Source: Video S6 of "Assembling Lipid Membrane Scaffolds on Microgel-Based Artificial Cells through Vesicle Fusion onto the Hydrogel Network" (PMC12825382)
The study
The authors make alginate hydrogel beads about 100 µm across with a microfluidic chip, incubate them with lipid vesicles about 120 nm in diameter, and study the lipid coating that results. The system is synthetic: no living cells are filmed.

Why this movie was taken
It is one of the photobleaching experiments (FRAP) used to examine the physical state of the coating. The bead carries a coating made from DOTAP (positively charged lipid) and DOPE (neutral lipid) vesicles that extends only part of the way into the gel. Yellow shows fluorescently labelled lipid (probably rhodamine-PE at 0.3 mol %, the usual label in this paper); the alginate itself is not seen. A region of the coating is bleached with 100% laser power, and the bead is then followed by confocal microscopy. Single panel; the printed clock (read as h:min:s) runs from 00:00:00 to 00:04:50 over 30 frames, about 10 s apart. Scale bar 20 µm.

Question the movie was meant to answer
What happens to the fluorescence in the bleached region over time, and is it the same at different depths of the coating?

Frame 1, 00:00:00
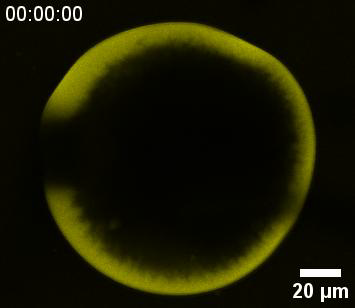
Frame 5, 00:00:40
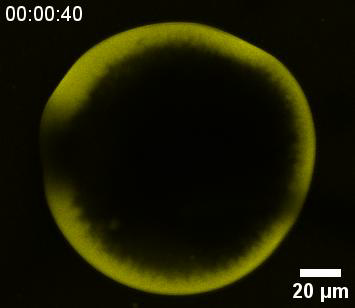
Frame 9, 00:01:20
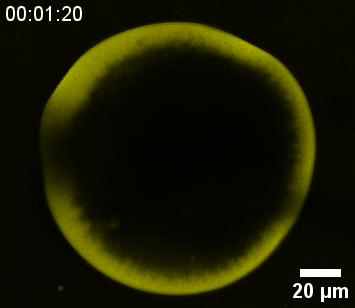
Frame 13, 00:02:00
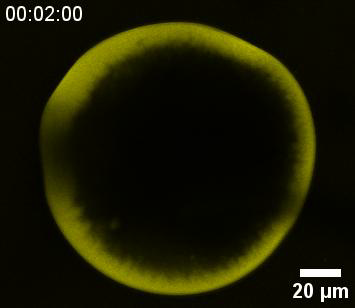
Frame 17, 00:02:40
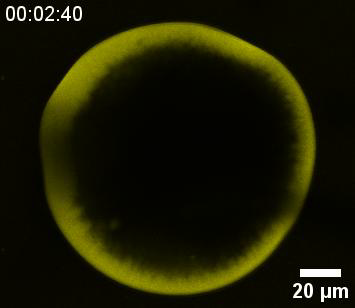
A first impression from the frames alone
The middle of the gap fills faster, and more linearly, than the softening of its edges predicts. Seen: the bleach edges soften only modestly while mid-gap coating rises almost linearly, by 6 to 7 points per 40 s, to about half the flank level (notes). Edge softening suggests about 0.3 µm²/s, mid-gap filling about 1 µm²/s, and recovery driven by in-plane diffusion alone should already be slowing. Inference: one diffusion coefficient in one plane does not describe this. Candidates are supply from above and below the plane, a fast lipid population alongside a slow or trapped one that preserves the edge, or a spatially uniform source such as label transfer from the medium. Each leaves a different spatial profile.

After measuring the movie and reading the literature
Bleached gap refills partly from outside the slice
In this one bead, the middle of a bleached stretch of lipid coating refills about twice as fast as sideways spreading within the imaged slice would allow, so some of the returning label probably comes from above and below the slice, from the liquid, or both; the movie cannot say which.

First, what could not be tested: there is no z-stack, wash, second bleach width or pre-bleach frame, so the cause stays open. One check came out against the claim: in Video S4 the mass balance (52%) does not differ from its own in-plane control (58-60%).

When label returns to a bleached stretch of fluid membrane only from its two sides, the flanks must lose what the gap gains, and the blurring of the edges must predict the filling of the middle. In the one bead of Video S6 neither holds.

I unrolled the coat along its contour. The middle climbs from 5 to about 56 grey levels in 290 s, near 47% of the flanks. Started from the measured first profile, the edges ask for about 0.3 µm²/s and the middle for 1.1, matching the first reader. Part of that gap is slow brightening of the deep coat: after drift correction the mismatch is about twofold at 5-10 µm depth, and 1.6- to 4.6-fold in the outer layer, where the two edges disagree. The near-linear rise is not diagnostic. The mass balance is stronger here: the flanks lose 23-39% of the gap's gain, against 76-115% in simulated in-plane movies.

Trapped lipid, a fast and a slow lipid, different mobility in the gap and display gamma all fail. A patch about as tall as wide (half-height 17-21 µm) lets one coefficient of 0.42-0.45 µm²/s fit edges and middle far better, whatever edge softness is assumed. Uniform first-order exchange fits equally well. Neither reaches the noise, and optics suggest a taller bleach. The outermost layer rises without lag while deep layers lag, which hints at refill from outside, but surface supply alone has the wrong depth pattern.

Video S4 repeats the edge-middle mismatch (0.9 vs 0.5). The DOPC control, S5, keeps sharp edges; its rise is mostly returning medium light, which argues against dye recovery but does not demonstrate refill of the coat.

The paper plots only averaged recovery (S19). For another bead it prints 0.045 µm²/s (S20); the drawn circle and hand-read curve give 0.34-0.45, in line with this movie.

Verdict: observation confirmed in one bead, partly repeated in one of two movies; "a second population or source" is only partly supported, since finite bleach height suffices. That is a known FRAP pitfall (PMC5910415; PMC6451077).

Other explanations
1. Uniform exchange with the medium (0.3 as main part). For: equal fit (rms 3.9, 2.2; S4 1.0), near-constant rate 0.00105 per s, medium faintly fluorescent and darkened beside the gap (5.1, later 6.4). Against: 120 nm vesicles should not reach 10 µm deep directly (inference); supply through the outer face alone is too fast at the surface (9.3 vs 6.8 at 20 s) and too slow deep (22 vs 31 at 290 s); the fitted rate in S4 is about half (0.0005).
2. Mobile plus immobile in plane (0.03): predicts a fast rise then plateau.
3. Fast plus slow mobile lipid in plane (0.06): rms 6.7, 5.2; mid-gap residuals -7 to +17.
4. Different D in the gap (0.02): no improvement.
5. Display gamma (0.03): mid-gap still 9-10 levels short.
6. Dye dark-state recovery (0.03): in S5 the gap peak stays within about 3-6 levels of the medium; assumes the same label.
7. Drift or general brightening: far coat about 0%, +10%, +23% by depth. It inflated the uncorrected mismatch but does not remove it.
8. Glow from the medium: next to the S6 gap it changes only about 1.3 levels, too little for a 50-level rise.

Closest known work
Nearest: PMC5910415 (PyFRAP, opened in passages): reducing 3D geometry to 2D can give >200% error in D; starts from the first post-bleach image and allows uniform production. Same principle; embryos and solutions, not a lipid-coated gel.
PMC6451077 (opened in passages): pixel-based FRAP; 2D analysis requires an axially extended bleach, the assumption questioned here.
PMC4936743 (opened in passages): rhodamine-DOPE 1.9 µm²/s in supported bilayers, 3.7 in giant liposomes, 4.1 in sponge phases; vary bleach size to test Brownian motion. No edge-middle conflict in passages read.
PMC12825382 (source, opened): whole-region curve only.
PMC4479983 (one passage), PMC6318628 (no FRAP match), PMC10530932 (abstract only).
Left as new: the edge-middle and mass-balance numbers for this coating, and the likely tenfold discrepancy in S20. The principle is not new.

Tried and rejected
- In-plane fits: one D, two mobile species, mobile plus immobile, gap-specific D.
- Gamma correction.
- Surface-flux exchange alone; with W free, its rate went to zero.
- Separate radial D: ran to its bound of 300 µm²/s, discarded.
- My earlier use of S4 mass balance as support: withdrawn after its control read 58-60% against 52%.
- My earlier use of S5 as surface refill in isolation: withdrawn. In a row across its gap the medium rises 5.8 to 23.8 and the peak 8.2 to 29.8, with the bead drifting about 4 px, so most of the rise is medium light.
- Linearity as evidence: single-D curves are also nearly straight after their lag.
- 10-14 µm mass balance: control fails.

